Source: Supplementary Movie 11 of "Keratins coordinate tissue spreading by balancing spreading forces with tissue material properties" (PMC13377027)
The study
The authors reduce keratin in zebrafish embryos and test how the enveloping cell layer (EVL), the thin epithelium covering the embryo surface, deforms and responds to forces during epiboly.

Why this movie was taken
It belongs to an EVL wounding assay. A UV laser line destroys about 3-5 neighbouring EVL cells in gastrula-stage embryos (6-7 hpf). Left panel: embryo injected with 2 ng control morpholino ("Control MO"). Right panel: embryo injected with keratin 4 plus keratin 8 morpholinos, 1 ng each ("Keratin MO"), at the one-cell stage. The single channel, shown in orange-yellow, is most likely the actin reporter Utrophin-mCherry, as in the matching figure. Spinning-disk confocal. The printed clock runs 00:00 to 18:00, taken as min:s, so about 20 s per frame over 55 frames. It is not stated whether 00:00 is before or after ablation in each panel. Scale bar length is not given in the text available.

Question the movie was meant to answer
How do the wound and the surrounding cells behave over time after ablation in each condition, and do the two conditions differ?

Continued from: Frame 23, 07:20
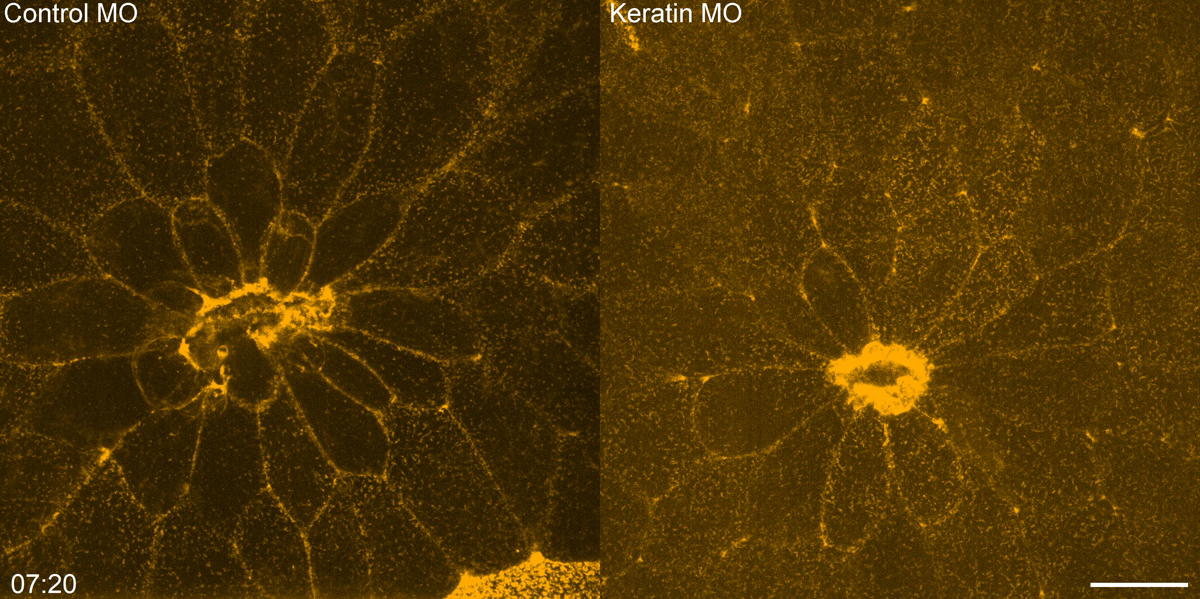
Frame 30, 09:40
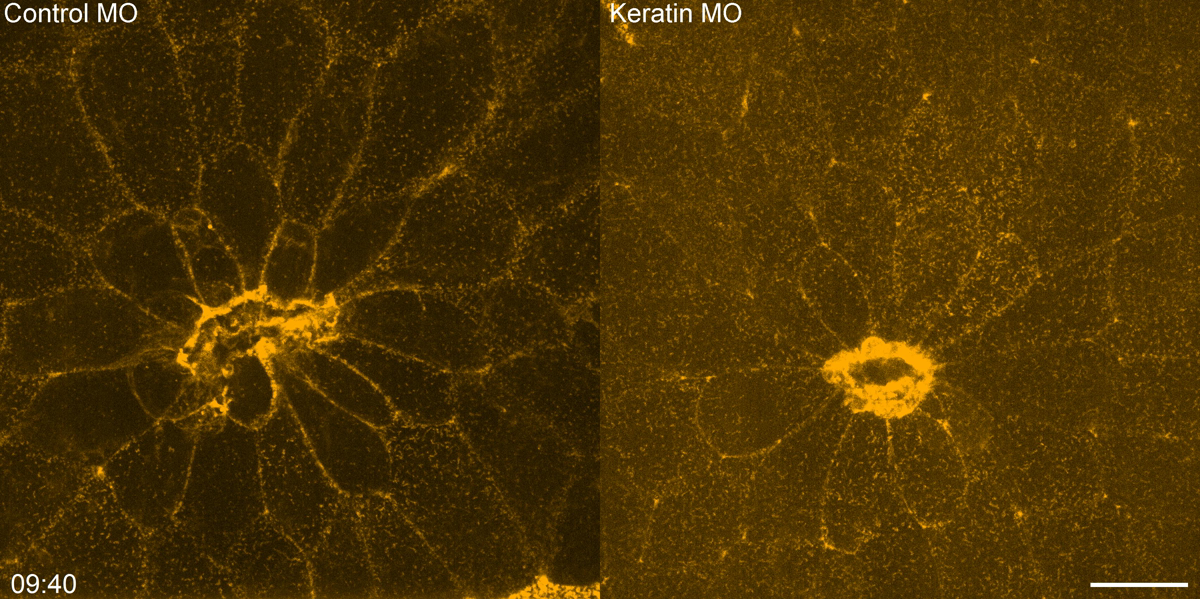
The wound rims have stopped shortening and begin to give way outward, while in the control epibolic pull regains ground. Its margin-side tissue follows the yolk cortex more closely than before, drawing the near side of the wound, including the smooth compartment, toward the margin, while the far rim follows by only about a third as much. The rim therefore no longer anchors those cells as firmly as I described at 07:20. The smooth, keratin-poor cell keeps its wedge shape, gains a thicker actin border and travels with its neighbours. Actin strands thicken across the remaining gap, leaving narrow slits beneath the far rim. In the keratin recording of this embryo the keratin-free gap has also become smaller, so cells are still closing in although the actin rim is not shortening.

The keratin-depleted EVL lets its ring widen: the outer outline grows by about a sixth, and the small opening enlarges again after its minimum near 07:00. Its outer neighbour borders dim, through loss of junctional actin or a focus change. The purse-string is probably being stretched by the surrounding tissue, yet the ring stays continuous, so keratin loss has not broken the cable.

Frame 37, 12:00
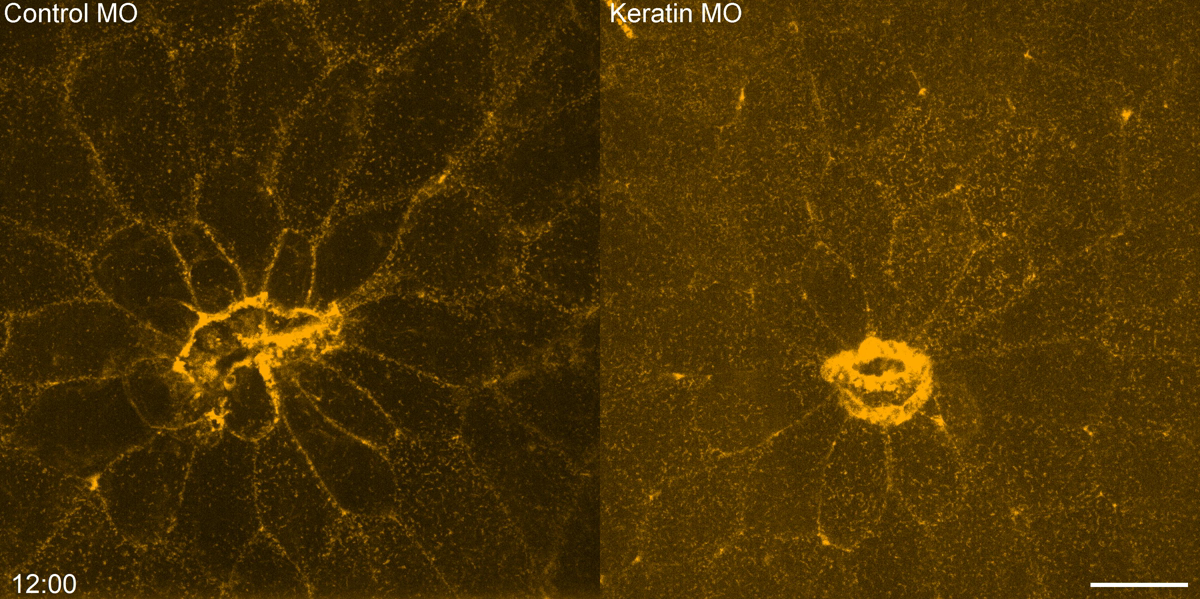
The keratin-depleted EVL still narrows its wound from the inside, although its outer rim no longer contracts. On one long side the thick actin band separates into two arcs: the inner one advances and halves the remaining opening to a slit, while the outer one stays or bows slightly outward. Neighbours' leading edges are probably advancing past the original cable; part of the cable peeling from its attachments, a fold or a change in depth could look similar. In Xenopus embryos, wounds likewise close first by cable contraction and then by edge protrusions that zip the sheet shut (PMC3820245). Neighbour borders keep dimming, so their load is hard to judge.

The control EVL begins a similar step. Its far actin rim moves marginward about a third as far as the margin-side cells, and the yolk cortex slides out of view. In the keratin recording of this embryo, keratin bundles of far-side cells now start to cross beneath or over this rim into the former gap, so cells advance while the actin line stays behind. At one end the mesh condenses into a bar, probably where fronts from the two sides approach each other. The smooth, keratin-poor cell travels marginward with its neighbours, and actin thickens along one of its borders. A keratin-free gap remains, so sealing is incomplete.

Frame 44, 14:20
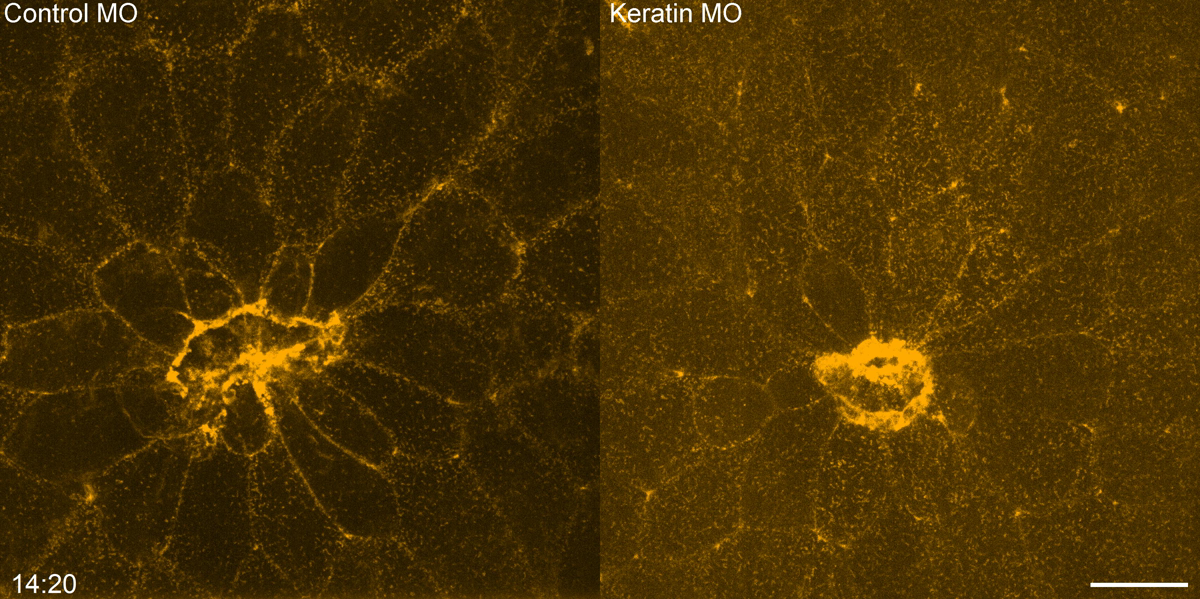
The keratin-depleted EVL has nearly sealed the opening inside its ring, while the outer arc keeps giving way. The inner arc moves up to the opposite side, reducing the opening to small slits with about a quarter of the area left at 12:00, and mottled, thinner actin covers the space behind it. That fits neighbours' fronts spreading past the old cable, which I raised at 12:00, although compacting debris or a deeper focal plane could look alike. The outer outline grows by another sixth or so, and one end is drawn out toward its neighbours, so they probably still pull on it.

The control EVL also keeps closing, beyond its far actin rim. The actin bar becomes a star-shaped mesh and shifts marginward, and the space that widens between mesh and rim is not open wound: in the keratin recording of this embryo, keratin-bearing far-side cells fill much of it and the keratin-free gap has narrowed to a short slit at the mesh. The rim is therefore a line of actin that the advancing cells have passed, and the mesh is where fronts meet. Margin-side vertices move about three times as far toward the margin as the far rim, so epibolic pull stretches the closing tissue. The smooth cell travels along, rounding as mesh covers its wound-facing end.

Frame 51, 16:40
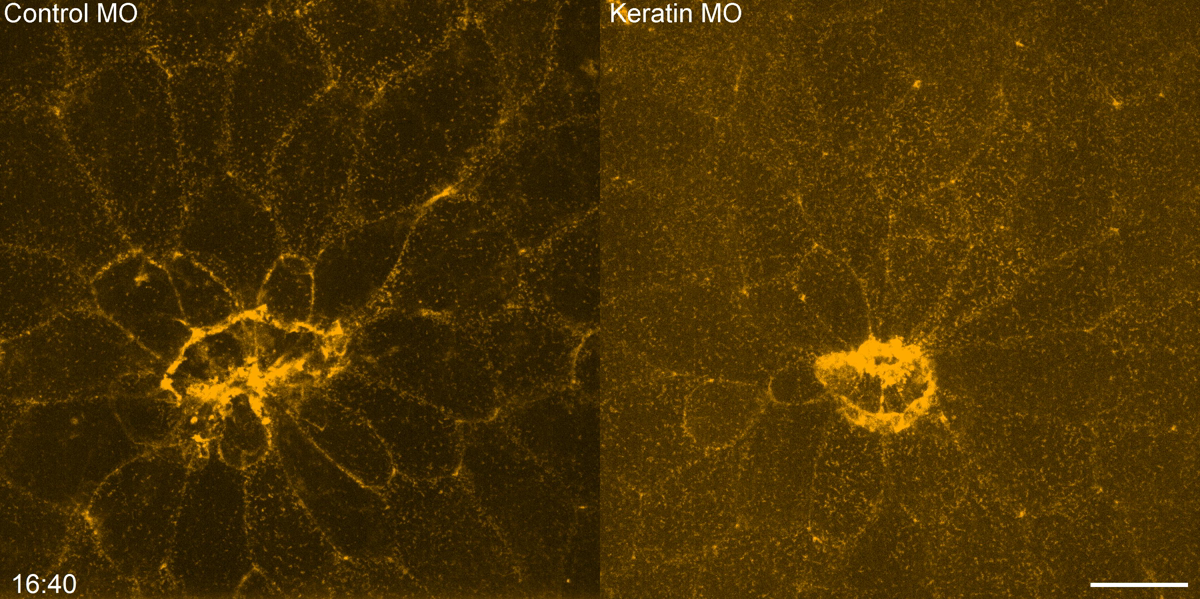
The keratin-depleted EVL stays nearly sealed. Its last opening remains tiny, its outer ring holds at nearly constant size, and the mottled actin between the arcs keeps about the same level as at 14:20. A fine strand now crosses that space in line with a neighbour border outside the ring, so it is probably the junction between two cells that have spread past the old cable, which supports covering cells rather than an opening mesh. A small neighbour at one end of the ring rounds up with a clearer border, perhaps because pull on it has eased locally.

The control EVL continues to close while being carried marginward. Margin-side vertices and the actin mesh shift farther than the far rim, so the dark spaces between mesh and rim widen, but far-side cells with keratin bundles now occupy them in the recording of this embryo and reach the mesh. The thin strand between rim and mesh runs along keratin-rich cell sides, so it is probably their shared junction. The keratin-free gap is down to a thin slit. The smooth, keratin-poor cell travels along without elongating, again suggesting it is carried more than stretched. Farther out, one border toward the far side concentrates actin into a thick streak, probably local junctional contraction or reinforcement.

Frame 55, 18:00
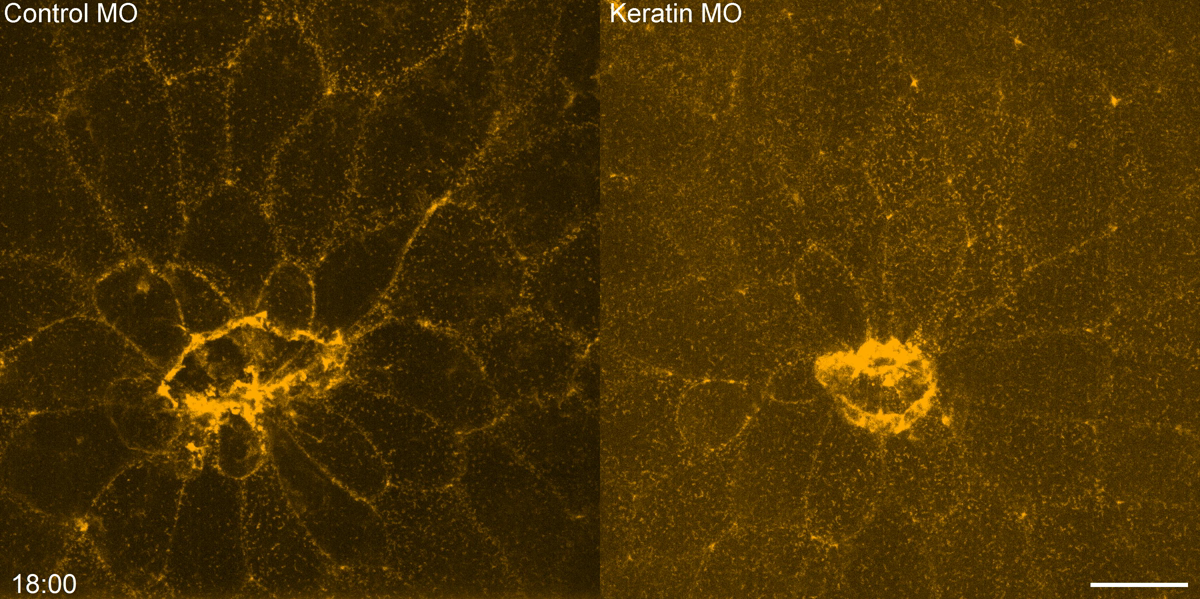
The keratin-depleted EVL ends with a wound almost covered inside a wide actin ring. The tiny opening near one long side persists, and the actin between the arcs stays at the same overall level; the strand that stood out at 16:40 blurs and fine radial streaks replace it, which is minor remodelling or a small change in depth. The small neighbour's rounded border fades, so my suggestion that pull on it had eased is now weak.

The control EVL is still carried toward the margin, but its near-side vertices now move only slightly farther than the far rim, so stretching across the wound slows. The mesh packs more densely over the smooth cell's wound-facing end. In the keratin recording of this embryo, keratin-bearing cells converge on the mesh from all sides and only a thin keratin-free slit remains, so the dark spaces beneath the rim are covered by cells. The thick streak on the outer border extends into a sharper line toward the wound, probably as that junction bears tension.

Both embryos therefore end close to sealed: a cable contracts first, then cells pass it and close the rest. Keratin-depleted cells can complete both steps, at least this far. With one embryo each and different wounds, small differences in recoil or rate cannot be judged.

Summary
The EVL is a tense epithelium that responds to a cut by building contractile actin around the wound and drawing neighbours inward; cells then pass this actin line to close the rest. The control is intact at 00:00; by 00:40 it has been cut, recoiled and begun contracting. Contraction reaches uncut rows: cells lose apical actin specks, borders sharpen, and the yolk cortex approaches until about 01:40. From 02:20 the margin side relaxes and actin rods return there, while far-side cells keep advancing, carrying the shrunken remains of cut cells. Focus hides much of the rim at 03:00-04:00; at 05:00 it is clear, with neighbours drawn into wedges. After 07:20 shortening has stopped and probable epibolic pull stretches the tissue marginward. From 12:00 far-side cells cross the actin rim, and the keratin recording of this same embryo (Supplementary Movie 10) shows the gap narrowing to a thin slit by 18:00.

The keratin-depleted EVL, freshly cut at 00:00, shows a complete actin ring by 01:40. This shortens strongly until 04:00, is smallest around 05:00-07:00, then widens again until its outline is about half as large again. Inside it an inner arc advances from 12:00, leaving a tiny opening after 14:20.

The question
The movie answers this largely for behaviour, but not for the effect of keratin. Each wound shows edge actin, rapid contraction to roughly a third of its length, wedge-shaped neighbours, a stall, outward give of the rim, and closure inside it (01:40, 05:00, 09:40, 14:20). Keratin-depleted cells can therefore form and tighten an actin ring and nearly close the gap. The conditions look different: the control contracts more widely and ends with an irregular, marginward-stretched rim, whereas the knockdown keeps a compact ring. That difference cannot be assigned to keratin. There is one embryo per condition, the knockdown runs some 20-40 s ahead so its recoil was probably missed, and wound size, label, focus and distance from the margin differ. Complete sealing is unproven in either.

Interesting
1. Control cells several rows away lose apical specks and contract within about a minute, then recover specks. A calcium or Rho wave may temporarily redirect actin from apical protrusions to junctions; in Drosophila embryos laser wounds trigger a calcium flash that spreads several rows back (PMC3629559). I am confident of the change, less of the cause, since focus may contribute. Image calcium, active Rho and myosin together in z-stacks, and block Rho-kinase.

2. In both embryos the outer actin rim stops shrinking and even widens while the gap inside keeps closing. In the control, keratin-bearing cells clearly pass the rim; in the knockdown the advancing inner arc and a strand aligned with a neighbour border suggest the same. Xenopus embryonic wounds also switch from cable contraction to protrusion and zipping (PMC3820245). Confidence is high for the control, moderate for the knockdown. Use membrane-labelled mosaic cells, and block Rac or PI3K after the ring has formed.

3. The control margin side is pulled in, then slips back as the yolk cortex retreats. Wound contraction and epibolic tension may compete. I am moderately confident, though the whole tissue also drifts marginward. Vary wound distance from the margin in both conditions, or relax the yolk actomyosin ring, with marked reference cells.

